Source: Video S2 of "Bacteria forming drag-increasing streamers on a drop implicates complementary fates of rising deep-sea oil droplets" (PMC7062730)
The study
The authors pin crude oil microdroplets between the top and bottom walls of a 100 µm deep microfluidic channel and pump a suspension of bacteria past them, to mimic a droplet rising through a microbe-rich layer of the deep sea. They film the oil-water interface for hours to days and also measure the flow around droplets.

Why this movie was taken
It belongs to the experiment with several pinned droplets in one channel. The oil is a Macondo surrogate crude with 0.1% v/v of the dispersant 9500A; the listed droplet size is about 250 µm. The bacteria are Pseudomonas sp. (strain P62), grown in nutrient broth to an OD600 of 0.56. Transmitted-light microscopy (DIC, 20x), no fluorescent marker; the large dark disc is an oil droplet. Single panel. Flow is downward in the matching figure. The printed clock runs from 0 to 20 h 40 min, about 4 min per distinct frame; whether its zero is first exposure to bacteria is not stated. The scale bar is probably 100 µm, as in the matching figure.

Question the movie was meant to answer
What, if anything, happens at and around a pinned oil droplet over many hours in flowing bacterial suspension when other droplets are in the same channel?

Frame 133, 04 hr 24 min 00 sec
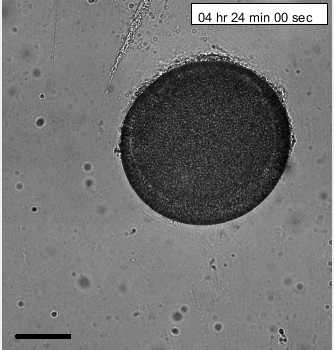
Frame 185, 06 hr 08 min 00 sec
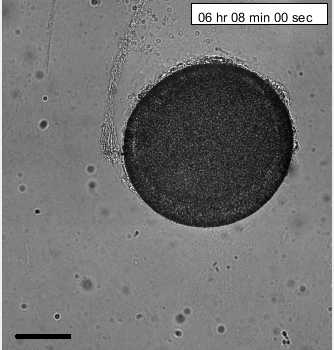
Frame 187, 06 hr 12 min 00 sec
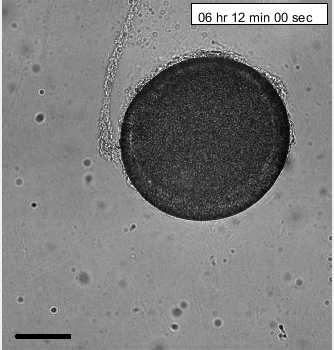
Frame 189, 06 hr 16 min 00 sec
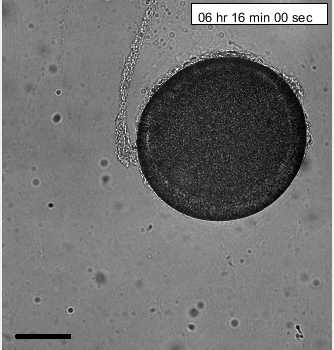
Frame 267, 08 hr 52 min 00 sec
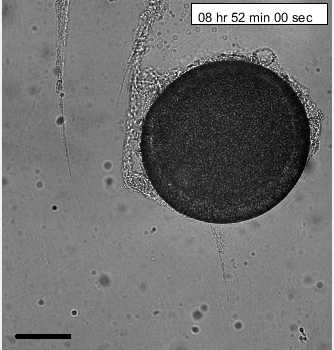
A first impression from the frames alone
Shoulder matrix lifts off the oil and points back upstream before joining the streamer. Seen: within about 20 min a pillar of granular mat rises from the shoulder. By 7 h 04 min its free end points upstream, almost parallel to the strand, and it meets the strand by 7 h 12 min. Established: passive drag should lay a flap downstream, so an upstream-pointing tip needs another force. Inference: the docked streamer may block the mat from sliding rearward, so that interfacial shear compresses it and it buckles off the oil. Alternatives are an unseen hair-thin filament pulling it, altered flow in the narrowed gap, or a captured aggregate. The event turns a single-point contact into a broad fusion.

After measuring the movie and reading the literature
Clump on oil drop bridges to neighbour's streamer
In one event, a clump of bacterial slime appears on the shoulder of an oil drop within a single four-minute interval and then swings sideways over about 24 minutes until it fuses with a strand from a neighbouring drop; it looks more like a clump caught from the flow than slime peeled off the drop, but its arrival was not filmed.

The reader saw matrix lift off the shoulder of an oil drop, point upstream and join a neighbouring drop's streamer, and inferred that a blocked mat buckles. The decisive test, watching the clump arrive, cannot be run: distinct frames are 4 minutes apart and show a slice about 5 um deep. This is one event.

The structure and fusion are real, but the onset is abrupt. Nothing stands on the shoulder at 06:44; at 06:48 a full-length beaded clump is there. Textured area jumps from 86 to 373 px2, against a median step of 12. Only the fusion and a loop at frame 255 gave larger jumps in the first 300 frames.

Its motion is mainly sideways. From frame 205 to 215 the tip moves 18.6 px laterally and 1.4 px upstream, while its axis turns from 49 to 15 degrees off upstream. An attached clump swept sideways could do this without any upstream force (inference).

Capture of a pre-formed clump is my preferred origin, about 0.6. The neighbouring mat kept its pattern in place, and the method does detect a body that slides. The upstream mat changed by -36 px2, so it did not supply +286. Of three abrupt clumps identified by eye in this movie, two lay away from the strand, one of them before docking. Video S3 also shows aggregates arriving, and the suspension recirculates.

Several results do not help. My depletion measure missed a visible downstream shift at frame 13, whole-ring balance is too noisy (SD 156 px2), and no such clump was caught in transit. Pattern matching failed. Mat entering focus from another depth remains possible, about 0.25.

Buckling behind a block is weakly supported, about 0.08. The docked front was still advancing from -107 to -125 degrees between frames 189 and 205, levelling off only by 217. A fast or three-dimensional buckle is untested.

What moved the tip is also untested. Strand and tip approached each other and a straight edge joined strand and mat, which would suit a thread, but sideways flow is equally possible.

The paper reports streamers connecting droplets, cites this movie, and shows the final fusion in Fig. 1G; I found no account of this step. The nearest opened work shows flocs caught on solid pillars (PMC4538384) and slow creep of their streamers. What is left as new is a single instance on an oil-water interface. Fast imaging with tracers at several depths would decide.

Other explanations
1) Mat from another depth moves or peels into the focal plane between 06:44 and 06:48: about 0.25. For: depth of field about 5 um in a 100 um channel. Against: in-plane mat pattern does not change nearby. Not excluded. 
2) First reader's compression and buckling behind a blocked dock: about 0.08. For: the strand is docked. Against: the docked front was still advancing before and at the event (-107 degrees at 189, -122 at 201, -125 at 205) and levelled off near -130.5 only by 217, so a block before lift-off is not seen; no precursor thickening, no in-plane sliding. A 3D or faster buckle is untested. Other origins: about 0.07. 
3) For the later motion only, an unseen thread pulling the tip: about 0.4 as contributor. For: tip and strand approach each other; straight edge afterwards; paper says threads much thinner than 1 um are invisible. Against: mid-gap texture stays at background until 215, which does not exclude bare threads. 
4) Flow diverted across the gap: plausible, untested; no tracers. Upstream flow is not needed. Fig. 3 shows flow splitting sideways around a lone drop in another experiment, without a strand. 
5) Drift, codec or focus artefact for the structure itself: below 0.03, since it persists for hours.

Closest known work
Nearest opened: PMC7062730 (source; same movie and final fusion, this step not described). PMC4538384 (opened): pre-formed flocs adhere to micropillars and are sheared into streamers within a second; same capture idea, but solid pillars and downstream streamers. PMC4997318 (opened): floc-derived streamers creep slowly over minutes or longer; no docking. PMC6760120 (opened): same chip, single drops; Marinobacter film collects at +/-45 degrees and flows rearward, Alcanivorax drops wrinkle; no bridging to a neighbour's streamer in passages read. PMC8526168 (opened): simulated streamers bridge pillars, cells adhere at upstream-face corners; growth model on solids. PMC9208754 (search abstract only): biofilm wrinkling depends on substrate adhesion. Left as new: one instance of a shoulder clump widening a streamer's contact on an oil-water interface.

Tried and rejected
Tip tracking in checks locked onto wall specks and the strand; replaced by a check. Gap boxes in a check overlapped the clump; strips in a check used. Template search for a mat source and depletion control and whole-ring balance were uninformative or failed. S3 jump ranking is noisy (median step 47 px2); only the 2563-2577 arrival was visually clear. Jumps near 573 are affected by the image edge. My earlier statement that the docked front never slowed was too strong: it levels off by 217.

